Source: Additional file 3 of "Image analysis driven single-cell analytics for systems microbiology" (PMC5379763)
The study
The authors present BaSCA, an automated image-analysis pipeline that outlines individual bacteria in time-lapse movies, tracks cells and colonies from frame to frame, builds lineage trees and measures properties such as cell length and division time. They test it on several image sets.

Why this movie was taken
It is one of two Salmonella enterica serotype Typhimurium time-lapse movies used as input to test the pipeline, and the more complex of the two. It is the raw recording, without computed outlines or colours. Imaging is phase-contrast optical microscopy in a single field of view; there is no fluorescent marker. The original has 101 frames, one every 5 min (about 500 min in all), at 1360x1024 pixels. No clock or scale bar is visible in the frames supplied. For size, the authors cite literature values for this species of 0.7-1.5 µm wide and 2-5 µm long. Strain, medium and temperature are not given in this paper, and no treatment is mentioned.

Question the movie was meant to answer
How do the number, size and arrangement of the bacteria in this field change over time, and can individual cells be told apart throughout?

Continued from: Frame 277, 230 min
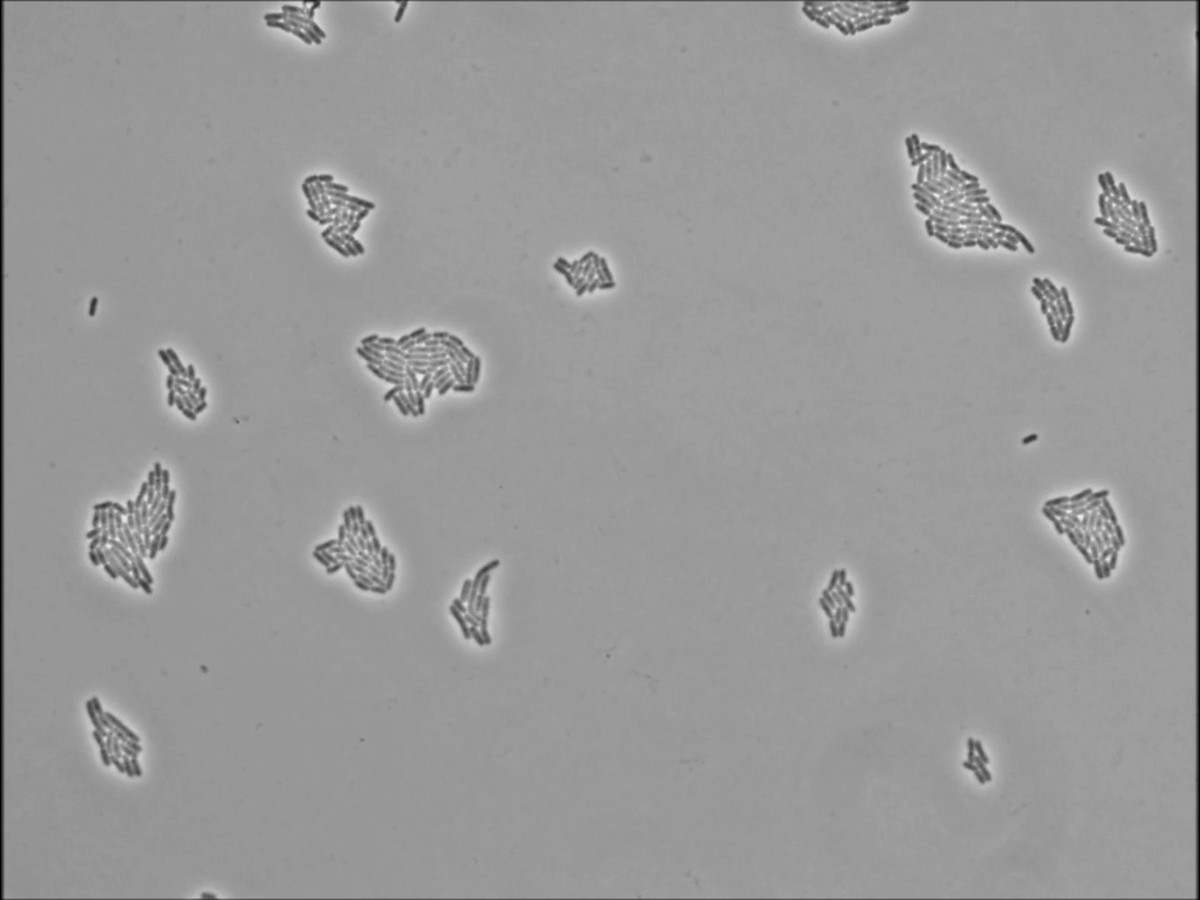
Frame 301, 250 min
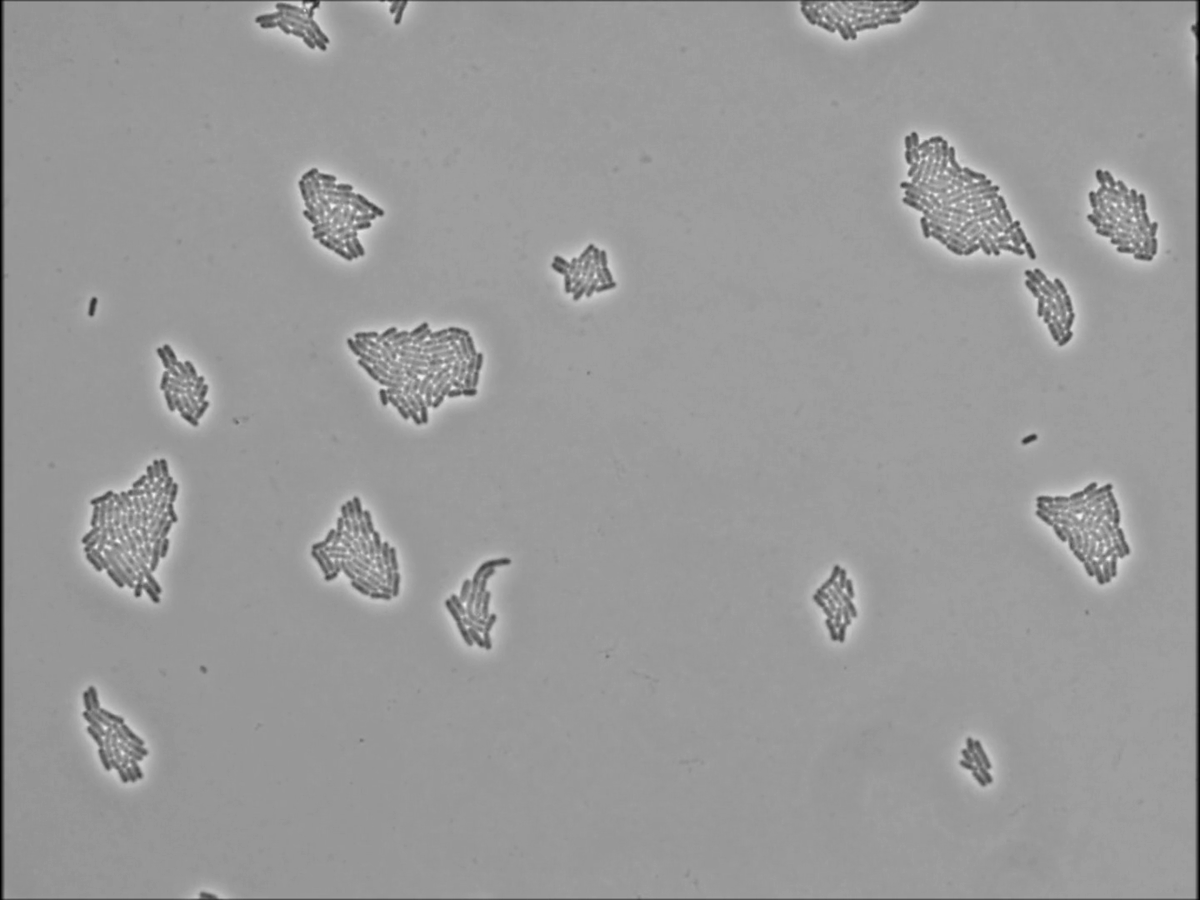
Growth resumes across the field. From about 230-235 min every family starts enlarging again, gaining roughly 30% in 20 min, equivalent to a doubling in about 50-55 min, only a little slower than before the stall. The late lower-right family and the small family right of centre recover as fully as the large colonies. A stall that starts and ends together and reverses without added medium argues against nutrient exhaustion; a passing change in temperature, light or oxygen is likelier, though the movie does not report which.

Much of the new cell mass fills indentations. In the merged leftmost cluster, the cleft between the two families fills steadily, then largely disappears between 245 and 250 min as many cells appear shorter and less aligned. New septa acting as hinges probably let compressed files slip sideways. The mixed-founder cluster left of centre likewise closes its lower notch, and its small internal gap shrinks away by 250 min.

In the crescent-shaped family, the exposed end bends progressively into a hook, probably turned by unequal pushing or drag. The large upper-right colony has nearly reached the family below it. The two short rods remain inert. Borders inside the merged patches are now harder to follow.

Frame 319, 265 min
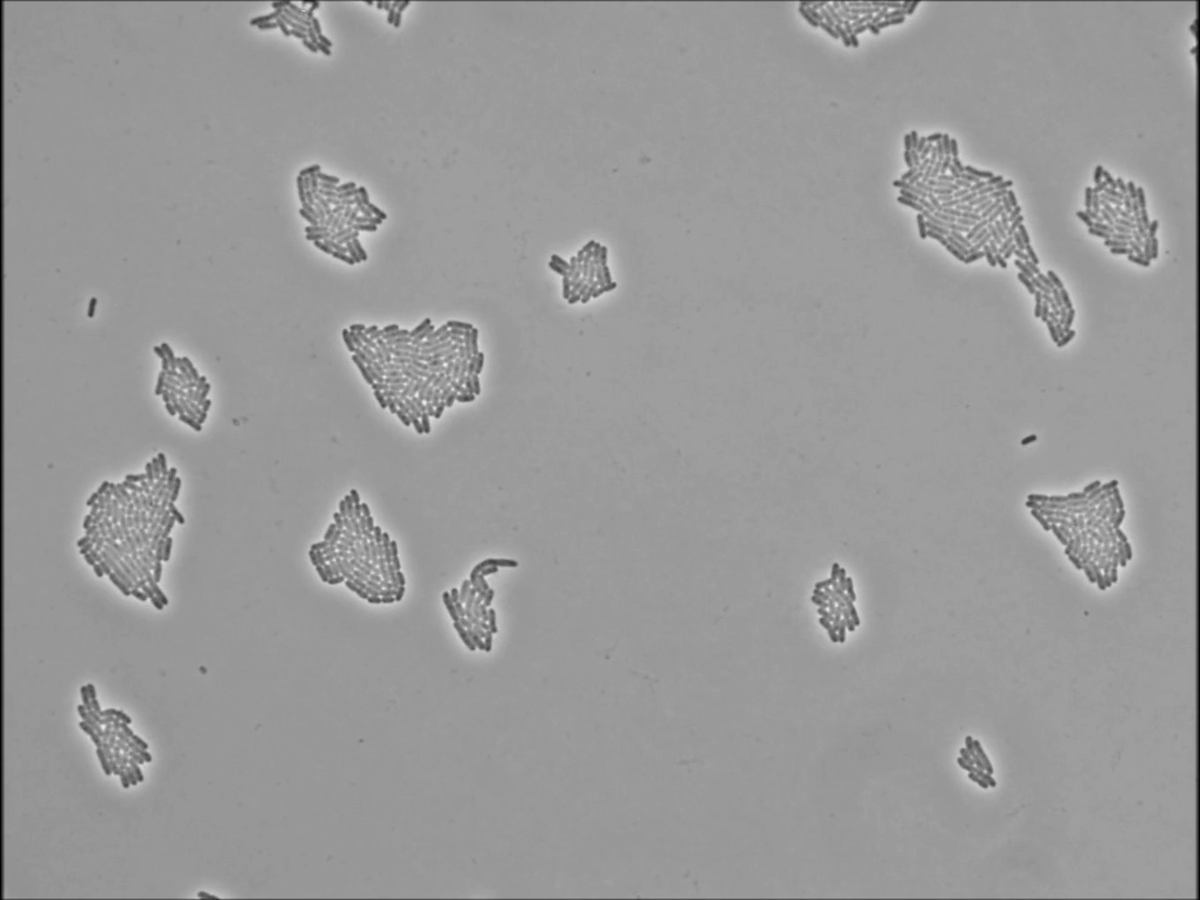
The recovered growth continues: most microcolonies gain about 15-20% in area over 15 min, a doubling in roughly an hour, and this expansion has closed another gap. The large upper-right colony meets the family below it between about 255 and 260 min and is joined to it by a narrow neck at 265 min. Since that colony already came from two founders, the cluster now probably holds three lineages.

The mixed-founder cluster left of centre fills its lower-left notch and becomes a smoother triangle. The family beside the crescent draws its side arm into a more compact sheet, while an edge cell in the leftmost cluster tips outward, so local pushing can also expel cells.

In the crescent-shaped family, the hook sharpens: its outer cell stays long and curved, while the files beneath it kink into separate short cells by 265 min, which suggests that new division sites are yielding there. The late lower-right family gains at least as much in proportion as its larger neighbours, so its small size reflects its late start. The two short rods remain inert.

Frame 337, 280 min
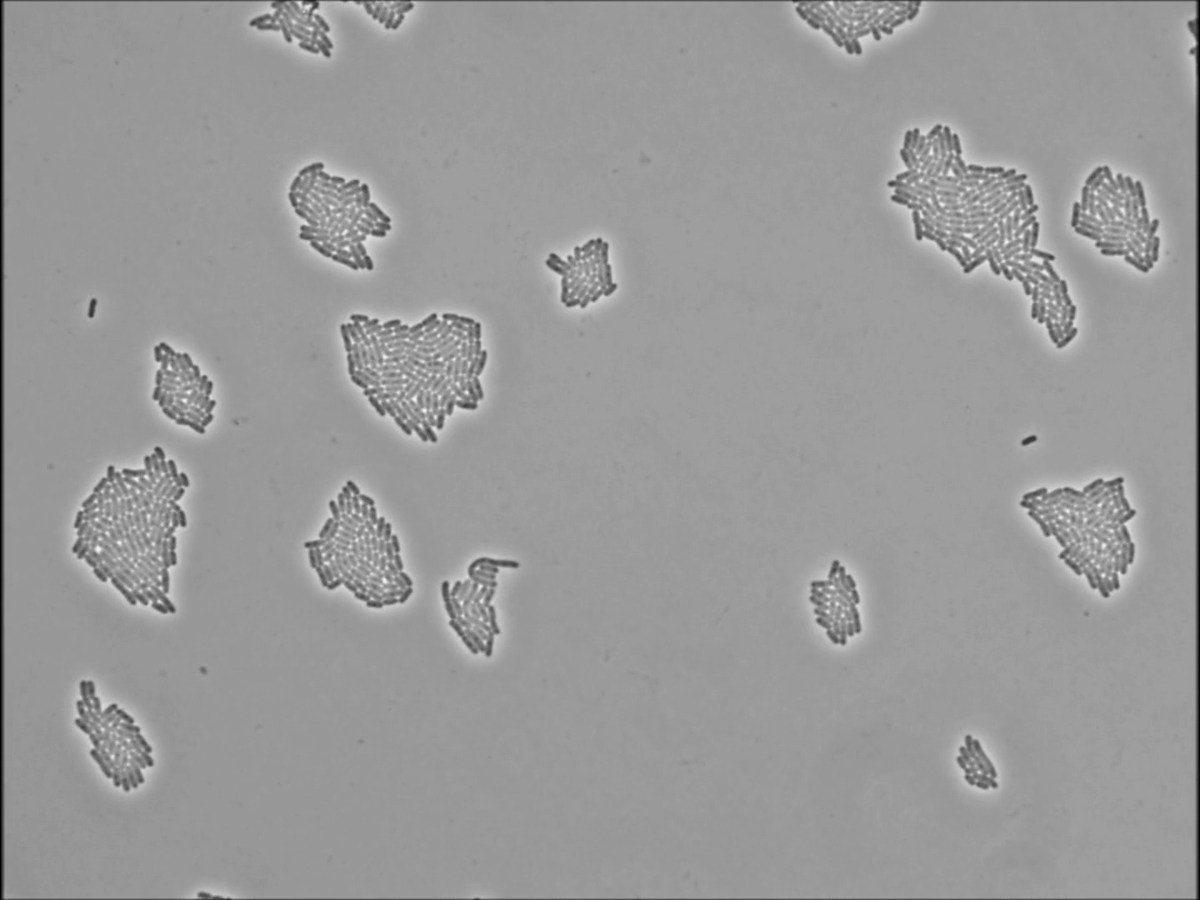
The microcolonies keep growing briskly, gaining roughly 17-27% in area over 15 min, a doubling in about 45-65 min. The small family right of centre and the late lower-right family expand nearly as fast as many large patches, so neither crowding nor late waking sets the rate; all these lineages behave as if they share the same conditions.

New mass is also remodelling the edges. In the upper-right cluster, cells crowd into the narrow neck and widen it, with one rod tipping outward there. The cluster's right flank has advanced, roughly halving the gap to the family beside it, so that contact is probably next. In the small family at left, the two projecting cells fold into the margin, and the leftmost cluster's tipped-out cell becomes less prominent by 280 min.

In the crescent-shaped family, short cells now stack inside the kink while the outer arm still projects, probably pushed there by growth behind it. The two short rods remain inert.

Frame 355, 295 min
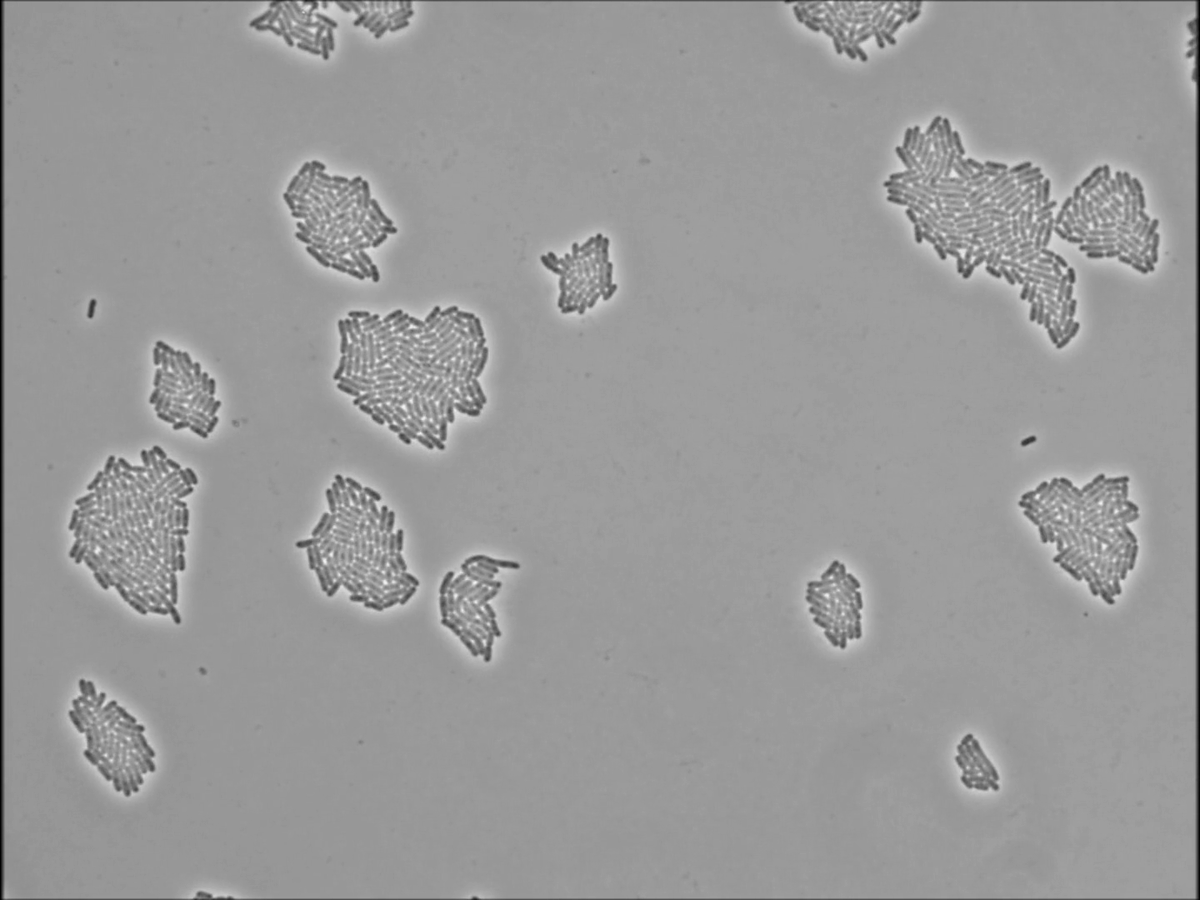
The microcolonies keep expanding at a steady, nearly uniform pace, gaining about 18-22% in area over 15 min, a doubling in roughly 55-60 min, and the contact anticipated at upper right now happens. The merged cluster's right flank and the facing edge of its neighbour both advance, narrowing the gap by about 290 min and closing it at one corner by 295 min. The front between them is only a point contact so far, but if the earlier tally is right, four lineages are now joined. The rod that tipped out at the neck has been reabsorbed into a broader margin, probably pressed in by growing neighbours.

Elsewhere, the mixed-founder cluster gains about a fifth in area, bulging along its upper edge, while the leftmost cluster fills its upper right shoulder and pushes one cell out at its lower tip. In the crescent-shaped family, more short cells pack under the bent arm, so its kink becomes a blunter shoulder. The late lower-right family keeps pace with the others, and the two short rods remain inert.

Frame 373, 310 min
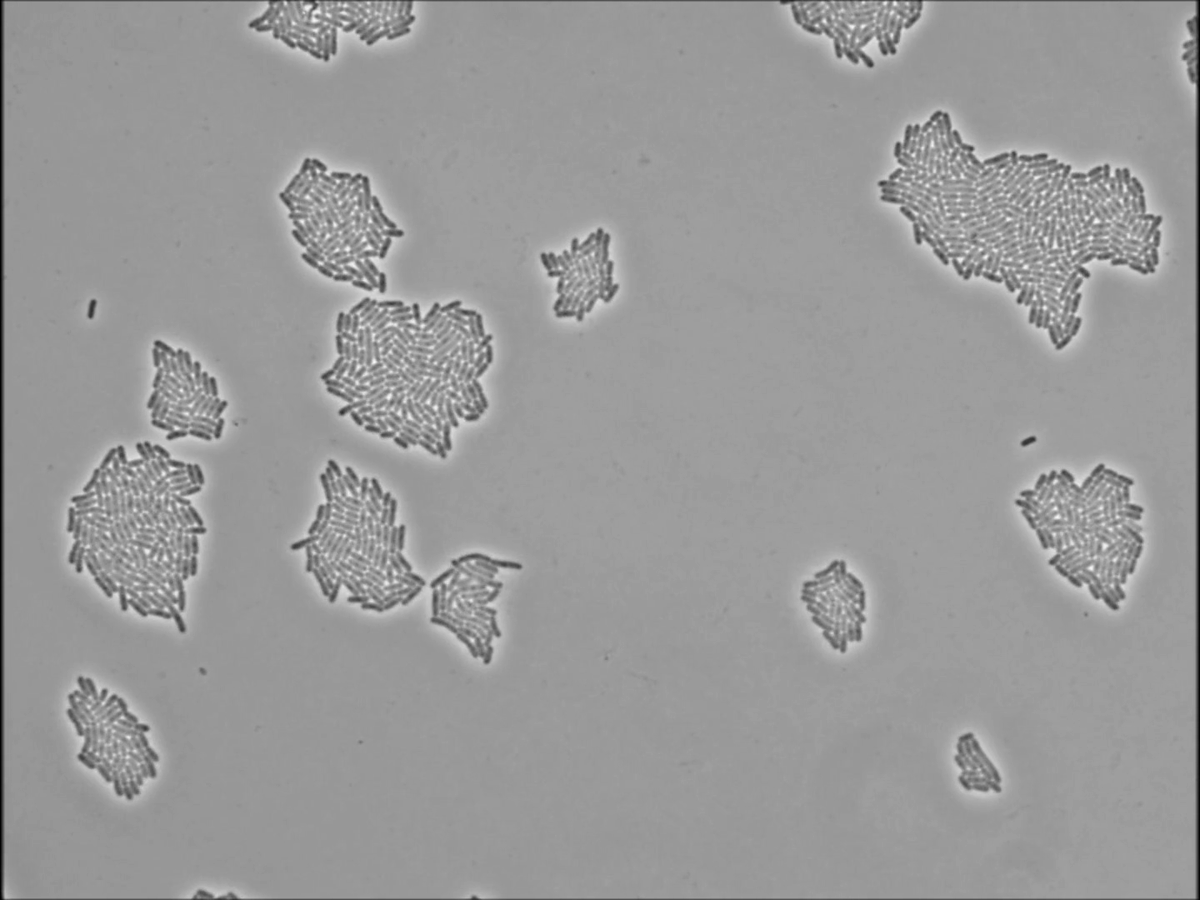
The microcolonies keep enlarging, most by roughly 10-20% in area, and growth at their edges turns the upper-right contact into a broad fusion. The point contact widens from about 300 min, and by 310 min cells have filled the upper notch, leaving no clear seam. Continued elongation probably presses the facing margins together while fresh septa let rods shift into the gap. If the earlier tally holds, four lineages now share one sheet, and cell packing alone no longer shows where they meet.

Other encounters are close. The crescent-shaped family and its left neighbour push corners toward each other until only a sliver remains, while the family above the mixed-founder cluster nearly meets that cluster's expanding upper edge. The small left family and leftmost cluster also converge. At the top edge, two families touch by about 305 min and are joined by 310 min, though part of each is out of view.

Inside the crescent, short cells fill more of the concavity while its bent arm persists. The late lower-right family gains about a tenth, slightly less than most, and the two short rods remain inert.

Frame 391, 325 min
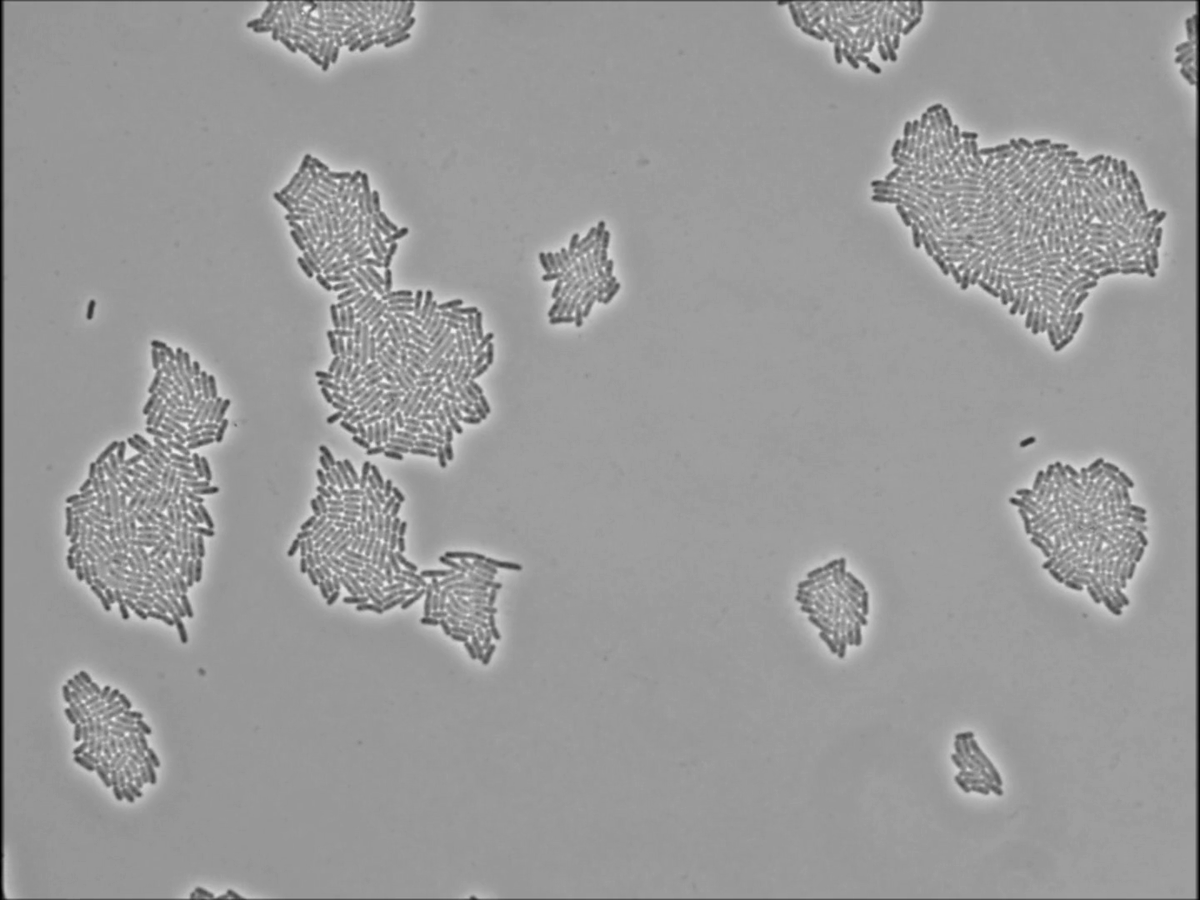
The three near-contacts flagged at 310 min have now closed, as steady elongation drives neighbouring margins together. The family above the mixed-founder cluster touches it by about 315 min, and by 325 min slanted rods form a neck several cells wide. The crescent-shaped family meets its left neighbour at a corner by 315-320 min, and the small left family joins the leftmost cluster at about 320 min, where splayed cells leave a small triangular gap. If the earlier tallies hold, these patches now contain at least three, two and three founders respectively.

Growth also rounds off concave margins. The right-hand family's deep upper notch closes by 320 min, and the crescent's concavity largely fills while its outer arm still projects, probably as rods divide and slip into the available space. Below the mixed-founder cluster, another gap is now only about a cell length wide. The isolated families, including the late lower-right one, all gain about 17-20% in 15 min, so families of different age and size still grow alike. The two short rods remain inert.

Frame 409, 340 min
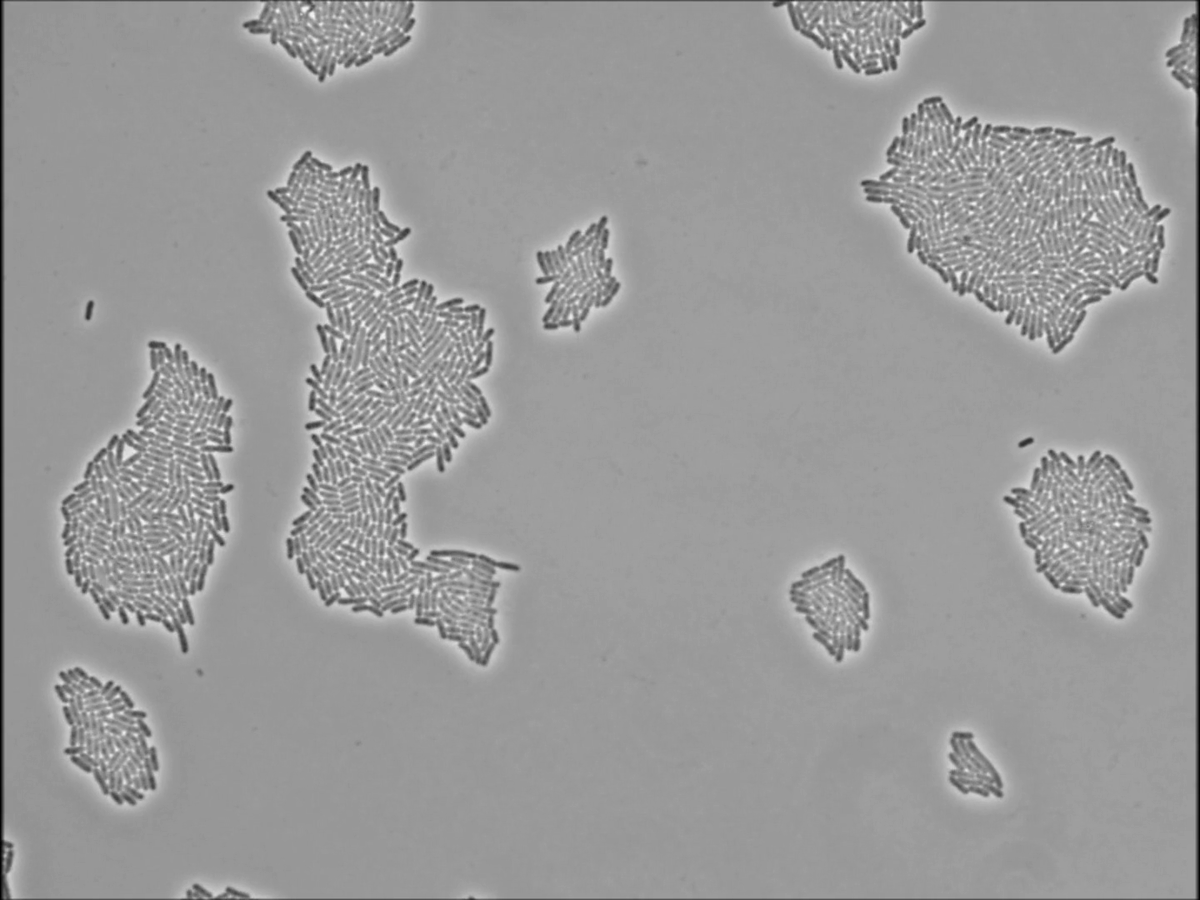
The gap beneath the mixed-founder cluster has now closed, so steady growth links that cluster, the family above it, the family below it and the crescent into one sheet. The first rods touch at about 330 min. The bridge widens by 335 min, and by 340 min obliquely packed cells have replaced most of the cleft. Such fast closure probably combines elongation with rods slipping and rotating into the space, perhaps as fresh septa yield. If earlier tallies hold, at least five lineages are now joined, and the seam alone no longer separates them.

The leftmost cluster likewise thickens its neck, yet its triangular gap persists, so neighbours may be bracing around it rather than collapsing inward. The upper-right sheet smooths its top margin and fills its lower-right hollow, while the crescent's outer arm still projects. Another family edges into view at lower left. The late lower-right family gains about 13%, close to the 14-16% of the other isolated families, and the two short rods remain inert.

